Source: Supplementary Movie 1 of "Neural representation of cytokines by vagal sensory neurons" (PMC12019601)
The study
The authors image calcium in nodose ganglia (which hold cell bodies of vagal sensory neurons) of living, isoflurane-anaesthetised mice, and test whether and how these neurons respond to inflammatory cytokines, in healthy mice and in mice with induced colitis.

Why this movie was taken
It gives example recordings for three cytokines put directly on the cervical vagus nerve, just caudal to the ganglion. VGLUT2-GCaMP6f mice carry the calcium sensor GCaMP6f in glutamatergic neurons (brighter when calcium rises). Three panels, from three separate experiments, sit side by side: IL-1β (left), TNF (middle), IL-10 (right). Each starts with a baseline; "ON" appears beside the name when the cytokine is applied. Usual doses in the paper are 200, 50 and 50 ng/mL, as 15 µL droplets. Miniscope recording at 20 frames per second, shown at 7.5x speed in greyscale with a DFF filter (fluorescence change, not raw brightness); example videos were denoised and brightness-adjusted. No clock or scale bar is described.

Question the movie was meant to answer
Does calcium activity in the ganglion change when each cytokine is applied, and if so where, when and how in each panel?

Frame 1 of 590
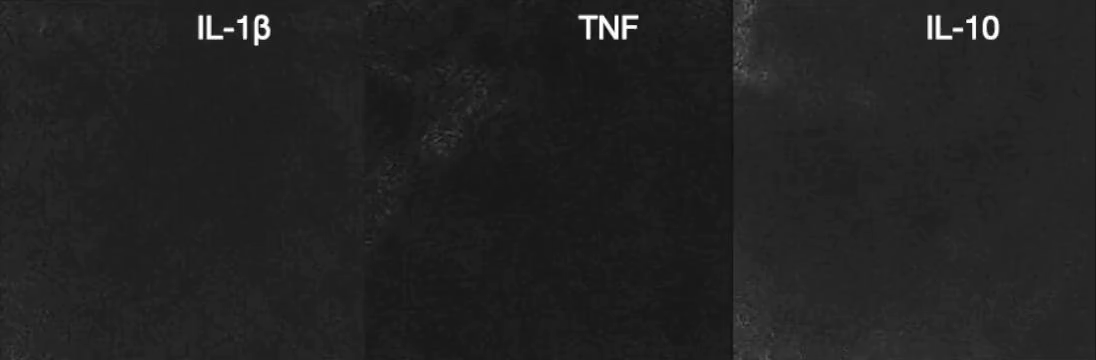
The three ganglia, each from a separate experiment, are near their calcium baseline, with no cytokine yet marked "ON". Each nodose ganglion packs together the cell bodies of vagal sensory neurons, whose single axon splits into one branch to organs such as gut, lung and heart and another to the brainstem. These neurons are mostly glutamatergic, so VGLUT2-driven GCaMP6f should label most of them. When spikes reach a soma, calcium enters through voltage-gated channels and GCaMP6f brightens; it decays over hundreds of milliseconds or longer, so it reports bursts better than single spikes.

The experiment asks whether IL-1β, TNF or IL-10, placed on the nerve just caudal to the ganglion, excites these cells. Cytokines could act on receptors on the axons, sending spikes to the soma, or indirectly through glia or immune cells; this movie alone cannot separate these routes.

No discrete, soma-shaped transient stands out now. Dark ΔF/F means little change from the reference, so silent or steadily active neurons may be present but unseen. The faint speckled patches in the TNF field and at the IL-10 field's edge are finer than somata and are probably noise or tissue motion. One frame cannot establish each ganglion's spontaneous firing rate.

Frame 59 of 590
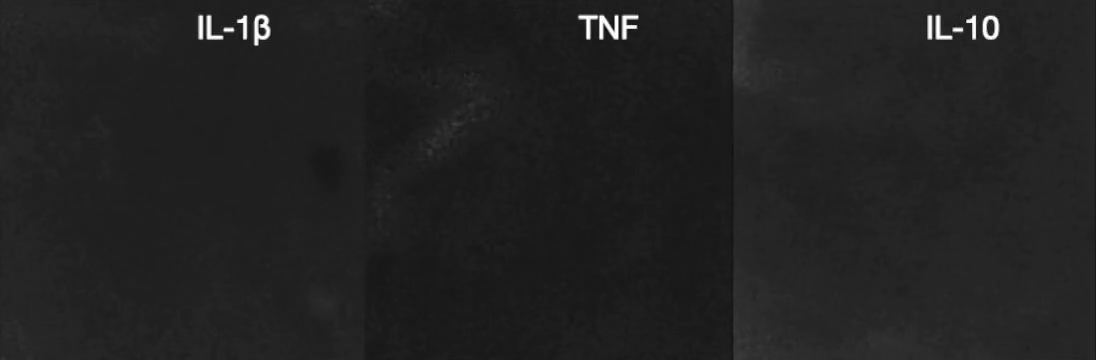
The ganglia are still at baseline, with no cytokine marked "ON", but none is silent: single neurons fire on their own while most stay near their reference calcium level. In the TNF ganglion, one soma near the upper edge rises to a clear GCaMP6f peak midway through and then fades in steps to a trace, as expected when a short burst lets calcium in and the cell then clears it. In the IL-10 ganglion, two small sites near the edge flash one after the other early on, each soon gone, and are probably similar. Such firing plausibly carries ongoing organ signals, such as lung stretch or gut tone, though the source is not visible here.

In the IL-1β ganglion, a soma-sized spot darkens and stays dark to the end of the interval. This could be a neuron that has quietened, but a focus shift or a shifting ΔF/F reference could look the same. A faint soma-sized rise also begins below it late on, so this ganglion too has weak activity before treatment. The persistent grain in the TNF field still lacks soma-like transients, supporting noise or motion. Later responses must exceed this sparse background.

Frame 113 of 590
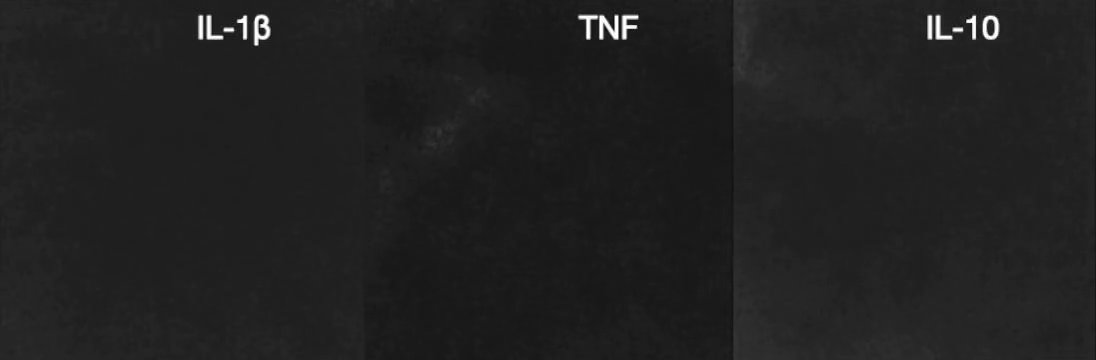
The three ganglia remain at baseline, with no cytokine marked "ON", and activity is still limited to scattered single cells. In the TNF ganglion, a compact GCaMP6f flash appears at the extreme upper margin and fades quickly, which fits one neuron, cut off by the margin, firing a short burst and clearing its calcium. As it fades, the soma that fired near the upper edge in the previous interval dips below reference and then jumps to a clear, brief second burst, followed by a weaker one. This neuron is therefore repeatedly active without any cytokine. Its dip could be a pause in firing, but a short running ΔF/F reference, already raised by the coming burst, could also draw a dark spot just before it.

The dark spot in the IL-1β ganglion fades back to reference early in the interval and no burst follows there, so any quietening was temporary; the faint rise below it also ends. The TNF grain and the IL-10 edge signal flicker in place, still favouring noise or motion. No ganglion shows rising, shared recruitment before treatment.

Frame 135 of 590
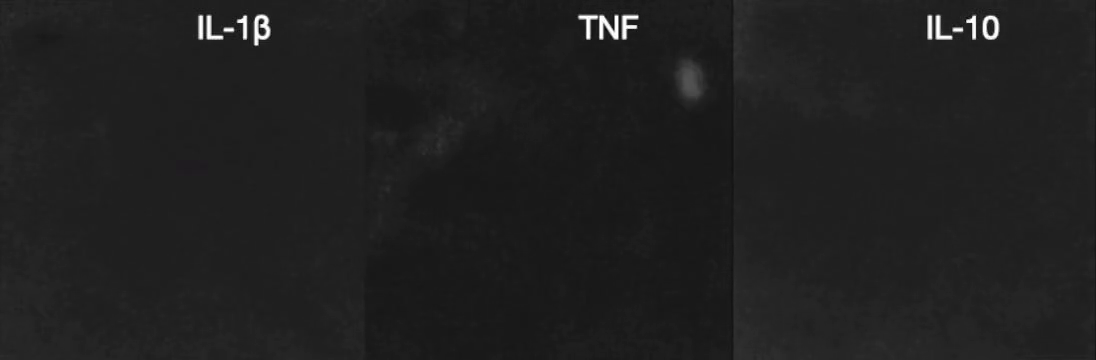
Two vagal sensory neurons in the TNF ganglion fire one after the other, still without any "ON" label, so this is spontaneous or organ-driven activity rather than a cytokine response. The first, a small soma near the upper edge, lies apart from both cells that flashed there earlier. It brightens gradually, peaks, then falls close to reference by the end. A gradual GCaMP6f rise suggests continued firing, with calcium entering faster than pumps and buffers remove it; the quicker fall suggests firing stopped.

As that signal disappears, a larger, brighter oval soma lights up across the ganglion, going from undetectable to strong within two frames. This fits an abrupt, intense burst. Their separation and different time courses suggest independent inputs, and one sequence does not show that they are linked.

The IL-1β and IL-10 ganglia show no clear soma transient. The TNF baseline therefore already includes strong single-cell events, so one bright neuron after application would not by itself show a cytokine effect.

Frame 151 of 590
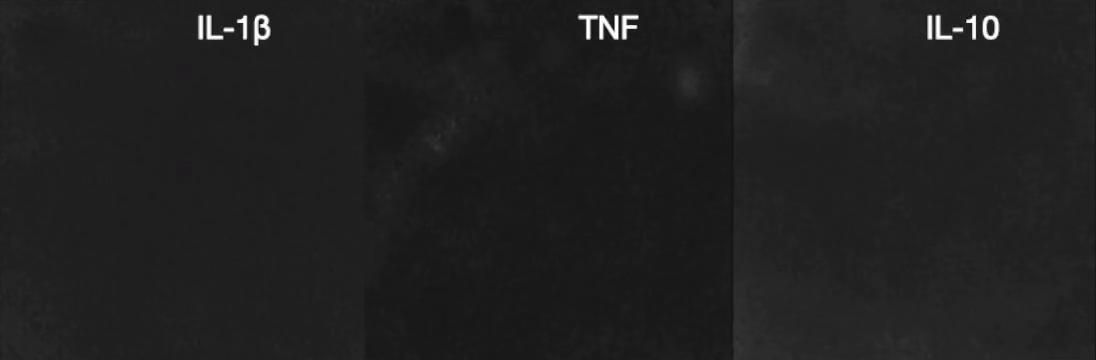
The oval neuron in the TNF ganglion is recovering from its burst. Its GCaMP6f signal stays strong at first, then falls steadily to about a third of its peak, while the soma keeps its place and outline, as expected if firing has slowed or stopped and pumps and buffers are clearing calcium. At 7.5x playback this decline probably spans several seconds, longer than GCaMP6f needs to report a brief spike burst ending. The cell therefore either took on a large calcium load or tapered its firing; the trace cannot separate these.

At the site of the small upper-edge neuron that has just fired, a soma-sized spot dips below reference and then largely recovers. This could be a post-burst pause, but a running ΔF/F reference still raised by that burst would leave the same dark after-image.

No neighbours are recruited, and no cytokine is marked "ON". The IL-1β ganglion stays quiet, and the IL-10 ganglion shows only a faint thin streak at its edge, more like fibre or tissue motion than a firing soma.

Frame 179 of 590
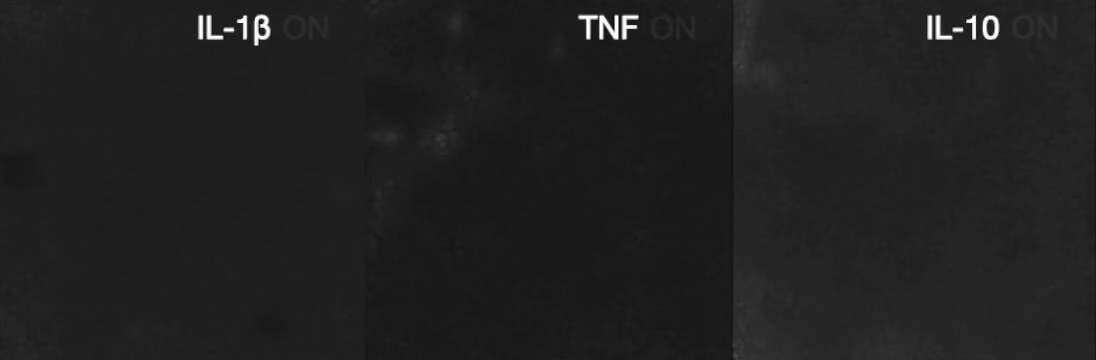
Several vagal sensory neurons in the TNF ganglion become active close together, just as the "ON" labels begin to fade in. The earlier oval neuron has cleared its calcium. A soma beside the grainy patch then brightens and stays bright. The upper-edge neuron that fired repeatedly earlier in baseline flashes again and is already fading, and the small neuron that fired just before the oval one slowly brightens a second time. All three begin before the label is visible, so they may be ongoing organ-driven firing; two of them had already fired clearly without cytokine. If the label lags the droplet, contact, cooling or an early TNF effect is also possible. The grain brightens into a rounder patch, but within its usual flicker.

In the IL-1β ganglion, a weak rise at the bottom margin comes and goes before the label, so activity there also precedes treatment. Two separate soma-sized spots then darken in turn, the first fading as the second deepens. No burst was seen at either site beforehand; quietening, a focus shift or a moving ΔF/F reference remain possible. The IL-10 ganglion shows only its flickering edge signal. No ganglion yet shows a response clearly tied to its cytokine.

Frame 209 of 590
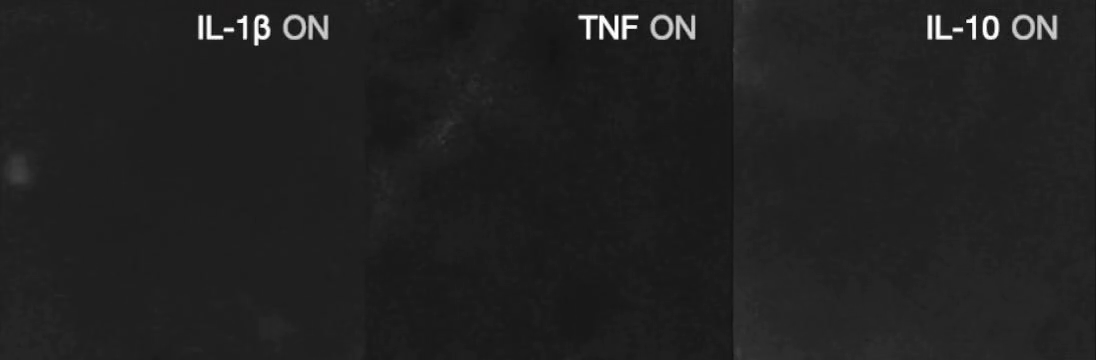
Two vagal sensory neurons in the IL-1β ganglion raise their calcium as the "ON" label strengthens. The two spots that had been dark return to reference, and then the edge soma brightens abruptly, holds its GCaMP6f signal for much of the interval and begins to dim, while the lower one turns faintly bright near the end. Dips and rises at the same sites link both to real neurons, but need not mean that firing first paused: an earlier pipeline for this preparation took its ΔF/F reference within 5-second segments [PMC10790314], and such a reference can be raised by a coming burst and darken the moments before it. IL-1β may have excited these cells, but ongoing firing or droplet contact could do the same.

The TNF ganglion shows brief, staggered firing. The soma beside the grain fades first, the small upper-edge neuron peaks and clears, the neuron that fired repeatedly before treatment gives another clear burst, and a cell farther along flashes weakly. By the end all are near reference, so TNF has produced no sustained or shared recruitment yet. The IL-10 ganglion shows no soma transient. Its neurons may be unresponsive, or the response may be slower.

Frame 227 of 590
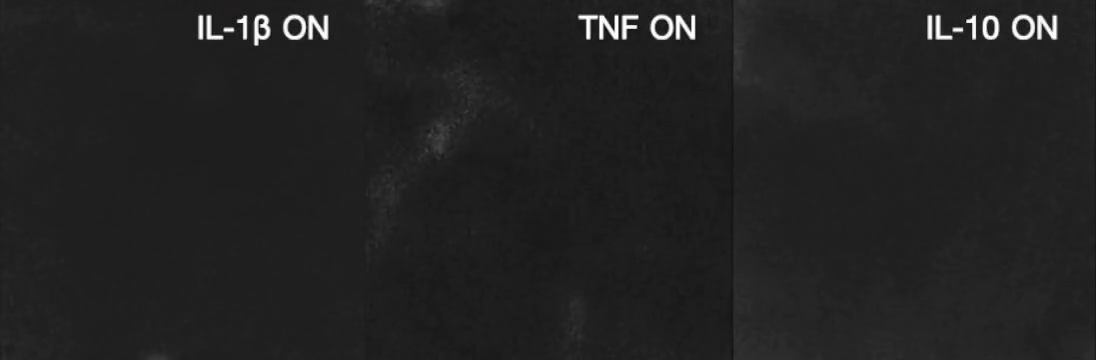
The TNF ganglion begins to show overlapping activity just after its "ON" label becomes solid, whereas the IL-1β neurons recover. In the TNF ganglion, the neuron at the extreme upper margin, which had flashed once before treatment, fires early and holds its calcium almost to the end, suggesting repeated firing. A narrow, elongated signal then emerges far from it near the end; it could be an axon segment or part of a soma.

The TNF grain also strengthens and extends into a branched, diagonal band, so random noise alone now explains it less well. Out-of-focus neurons or fibres could be gaining calcium together, but droplet-driven motion, or blood moving through a vessel, which can mimic neural activity in this preparation [PMC10790314], remains plausible. This timing fits an early TNF effect without proving one.

In the IL-1β ganglion, the edge soma fades smoothly to reference as it clears calcium, the lower one also fades, and a faint spot between them comes and goes, so no response is sustained. A signal appears at the bottom margin, at the site that rose weakly before the label. The IL-10 ganglion still shows only its faint edge streak.

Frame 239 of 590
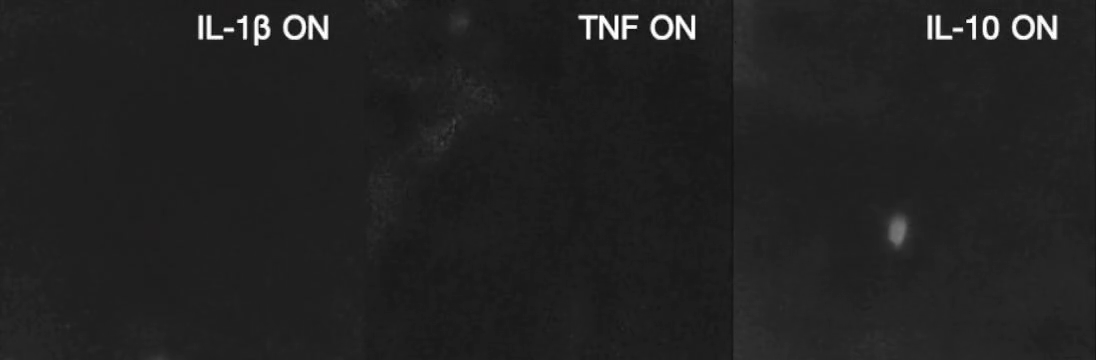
A vagal sensory neuron in the IL-10 ganglion fires the first strong, clearly soma-shaped transient seen there. Its GCaMP6f signal goes from undetectable to bright between neighbouring views, probably within a second, as expected when a spike burst rapidly opens voltage-gated calcium channels. The surrounding tissue stays at reference, arguing against a general motion or focus shift. Because IL-10 is already "ON", this cell is a candidate responder. However, the TNF ganglion produced a similar lone burst before treatment, so spontaneous or organ-driven firing remains possible. IL-10's classical JAK-STAT signalling acts largely through gene expression, so a direct effect this soon would probably need a faster route.

The TNF ganglion quietens: the narrow signal fades gradually, the margin neuron clears its calcium, and the grainy band weakens, so the apparent recruitment was not sustained. The small upper-edge soma faintly brightens again at the end. In the IL-1β ganglion, the neuron cut off by the bottom margin holds its raised calcium with little loss, which suggests continued firing of one cell, while the rest of the ganglion stays near reference.

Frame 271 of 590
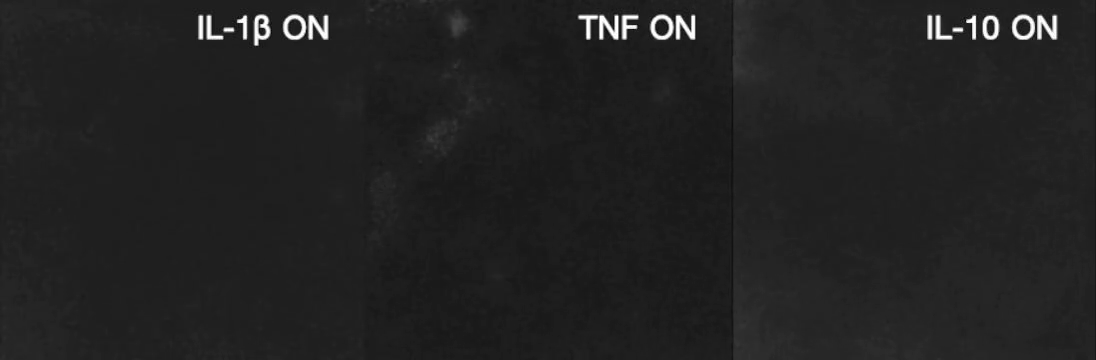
The IL-10 neuron ends its burst and clears its calcium. Its GCaMP6f signal holds briefly, then dims within a fixed outline to a trace and disappears, so IL-10 has not kept this cell firing. As it fades, a weaker, more diffuse spot appears beside it and is soon gone. This is probably a second, deeper neuron whose light is blurred by tissue, although one faint appearance is weak evidence. Two brief, neighbouring events do not amount to shared recruitment.

The TNF ganglion remains the most active. Its small upper-edge soma brightens, falls silent, then fires again at the same site by the end. In between, the extreme-margin neuron gives its second burst since "ON", having fired only once in baseline, and a faint signal returns far across the ganglion. Repeated firing of the same cells could be a modest TNF effect, but staggered single-cell bursts were also present before treatment. The grainy band changes only within its usual flicker.

In the IL-1β ganglion, the bottom-margin neuron loses part of its signal, brightens again and then clears, which fits two closely spaced bursts. It recruits no neighbours.

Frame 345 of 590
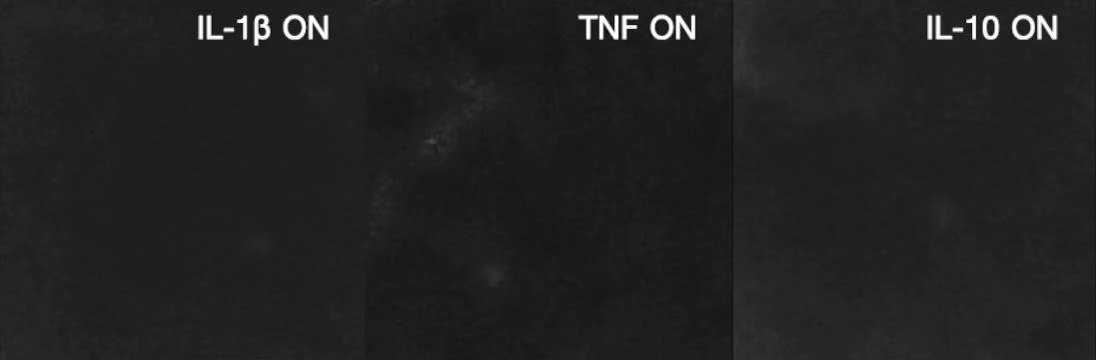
A second vagal sensory neuron in the IL-10 ganglion fires a strong burst near the end, its compact GCaMP6f signal jumping from undetectable to bright between neighbouring frames and fading to a blurred trace by the last view. It lies apart from the earlier IL-10 neuron, so two different cells have now each fired once since "ON". Surrounding tissue stays at reference, favouring calcium entry; a slow IL-10 effect or ongoing organ-driven firing could explain it.

In the IL-1β ganglion, a lone soma rises from undetectable to clear, holds its signal, then fades to a trace. Its decay probably takes seconds, so it more likely fired a train than a single spike. Appearing well after application, it fits a delayed IL-1β effect better than droplet contact, but spontaneous firing explains one cell equally well.

In the TNF ganglion, a soma far from the grainy band, silent until now, fires three separate bursts, the last just beginning as the interval ends. The upper-edge soma sustains and clears another burst, the extreme-margin neuron fires three times, and a weaker upper-edge cell flashes between them. The same few cells repeat with different timings, so TNF may be raising excitability in a small subset rather than driving one synchronous wave.

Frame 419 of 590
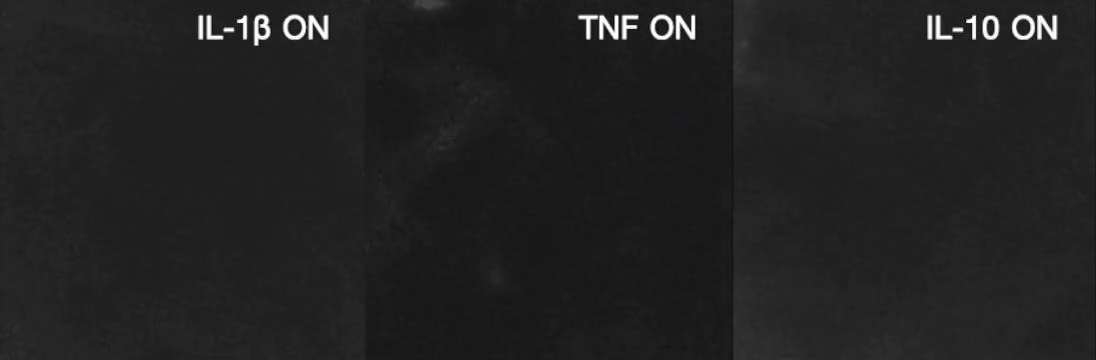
The TNF ganglion now shows mainly the same few neurons firing repeatedly, rather than recruiting many new ones. The soma far from the grainy band clears its calcium, then brightens twice more at the same site, returning to reference between bursts. Its bursts so far follow one another every 32-36 frames, a regularity that suggests a slow rhythmic input or an intrinsic oscillation. An upper-edge soma fires the strongest event, holding its GCaMP6f signal probably for several seconds before fading, which suggests a sustained spike train. As it fades, the neuron at the extreme margin fires, falls silent and lights up again at the end. Some of these bursts overlap, but the cells keep different timings, so separate inputs or intrinsic excitability fit better than a shared wave. The far soma was silent before TNF and the margin neuron fired only once, so TNF may have raised excitability in a small subset, although other cells here fired often in baseline. A cell at the side margin flashes briefly near the end. The band only flickers.

In the IL-1β ganglion, a blurred soma near its upper side holds raised calcium for about half the interval, then two weaker, shorter signals appear nearby; these are perhaps deeper cells. The IL-10 neuron finishes clearing its calcium and no further burst follows.

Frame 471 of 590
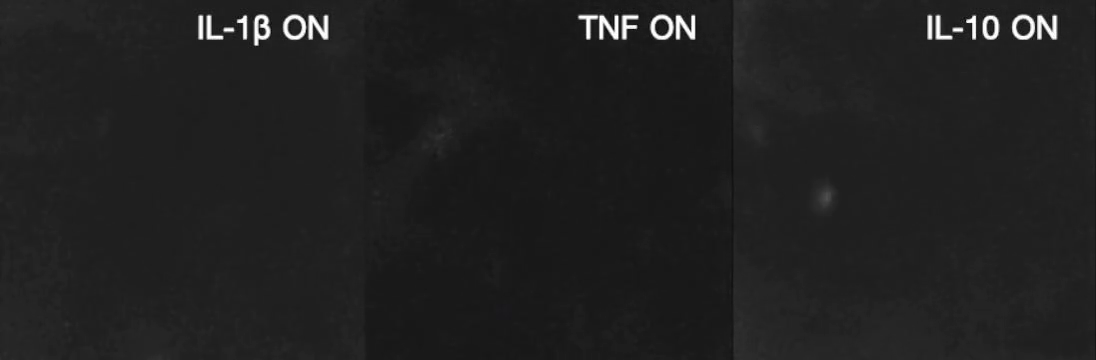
Another vagal sensory neuron in the IL-10 ganglion fires a strong burst at the end, its GCaMP6f signal going from undetectable to bright between neighbouring views while the tissue around it stays at reference. It lies apart from the two earlier strong IL-10 cells, so a third neuron has fired. Near the ganglion's edge, a site that already flashed in baseline brightens weakly, fades, then fires more strongly and is fading as this soma lights up. Coming long after application, these events could be a slow IL-10 effect, but the edge cell's baseline firing shows that at least part of this activity needs no IL-10.

In the IL-1β ganglion, the neuron cut off by the bottom margin, active there earlier, holds its calcium high for probably several seconds, then clears it. This suggests a spike train longer than its previous ones; only weak, blurred signals accompany it elsewhere.

The TNF ganglion keeps its staggered pattern. Two upper-margin signals fade, the soma far from the band gives a weaker, slower burst and clears, and the side-margin cell that flashed in the last interval fires longer, partly overlapping it. By the end little remains besides the flickering band.

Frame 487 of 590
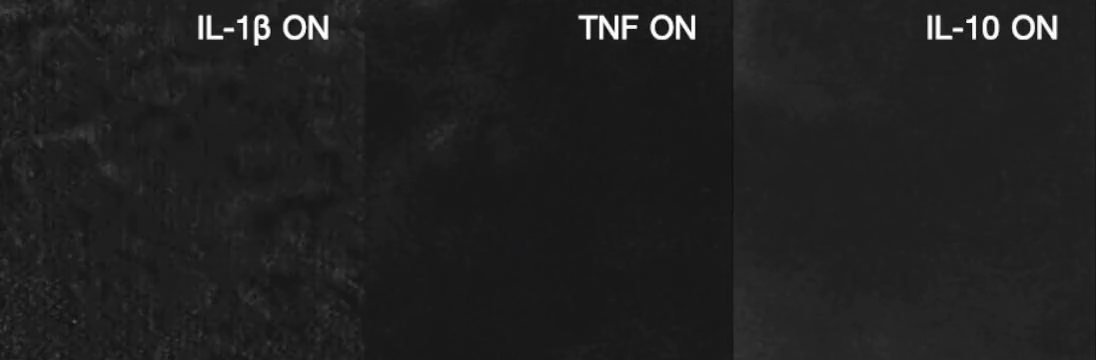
The IL-10 neuron ends its burst and clears its calcium. Its GCaMP6f signal stays strong at first, then dims within a fixed outline to a trace and disappears, probably over a few seconds, and the cell near the ganglion's edge also falls silent. Like the two earlier strong IL-10 transients, this is a single self-limited burst, with no sustained firing or recruited neighbours.

In the IL-1β ganglion, a blurred signal near the upper corner slowly brightens, and a very faint spot appears elsewhere, perhaps deeper cells starting to fire. At the very end, fine bright and dark texture abruptly covers the whole field. Calcium entry should brighten discrete somata, so paired light and dark edges instead fit the tissue shifting against its ΔF/F reference. In this preparation, breathing-related jolts produce intense ΔF/F noise that hides single cells for several seconds [PMC10790314]; the texture should not be read as mass activation by IL-1β.

In the TNF ganglion, the neuron cut off by the upper margin brightens briefly and begins to clear, continuing its repeated firing, while the grainy band only flickers.

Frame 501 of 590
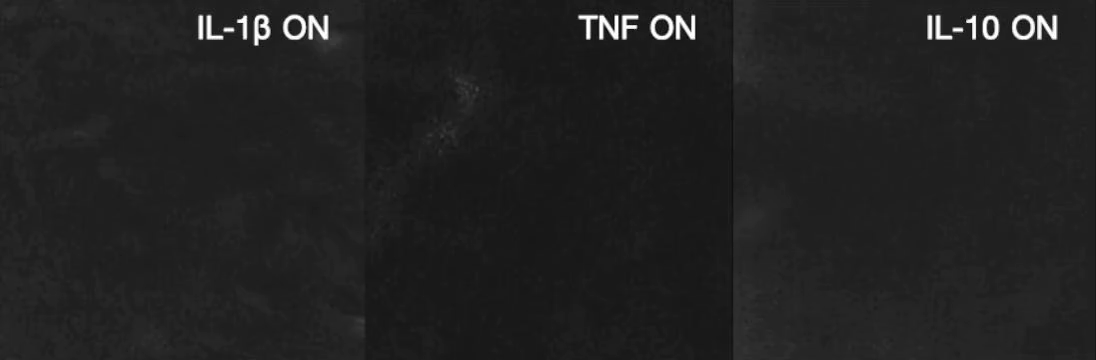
The IL-1β ganglion settles after its field-wide disturbance, and no mass activation emerges from it. The paired light and dark texture fades gradually across the whole field, leaving no group of bright somata, which supports tissue movement rather than shared calcium entry. This probably takes a few seconds, so slow settling of the tissue, or a running ΔF/F reference catching up, fits better than a single quick breath. The blurred upper-corner signal that had begun to brighten before the movement keeps strengthening through it. Because it started first and outlasts the texture, a slowly activating neuron is likelier than residual motion, though its unsharp outline keeps this tentative. A second compact signal appears at the side margin at the end.

In the IL-10 ganglion, a faint, blurred signal appears at the edge and holds, perhaps a deep or out-of-focus cell, but it is too weak to call a response. The TNF margin neuron has cleared its calcium, and no new discrete soma transient follows; the grainy band sharpens into two speckled patches at the end, still without soma outlines.

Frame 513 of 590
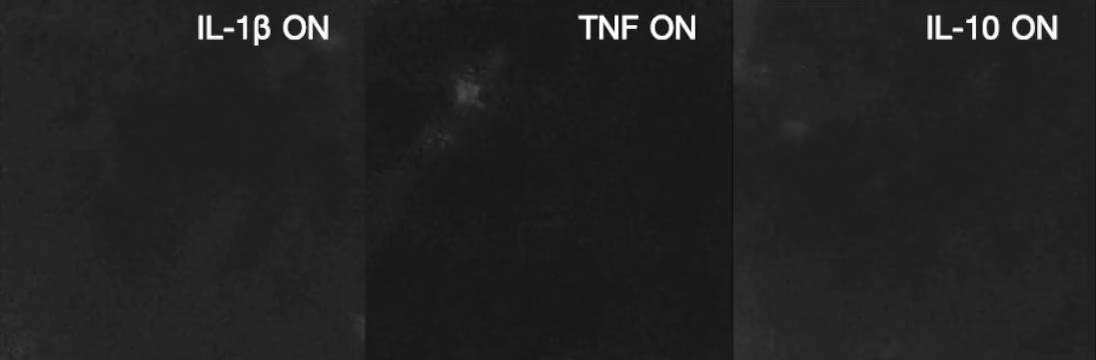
A vagal sensory neuron within the TNF ganglion's grainy band probably becomes active. The band's upper speckles merge into a continuous, soma-sized GCaMP6f signal that rises over neighbouring views and then holds its place, probably for a couple of seconds, while the rest of the band weakens. Tissue motion would be expected to shift the whole band alike, so a local plateau better fits repeated firing. The grain was earlier put down mainly to noise or motion, but this part may hold a neuron seen through scatter or out of focus. Its uneven, changing edge keeps that tentative, and one cell this late does not show a TNF effect.

In the IL-1β ganglion, the last motion texture clears while the upper-corner signal and one at the lower margin fade more slowly, consistent with one or two neurons clearing calcium and no lasting recruitment. In the IL-10 ganglion, the blurred edge signal fades, and a different, faint soma-sized spot appears only in the last view, so it needs follow-up.

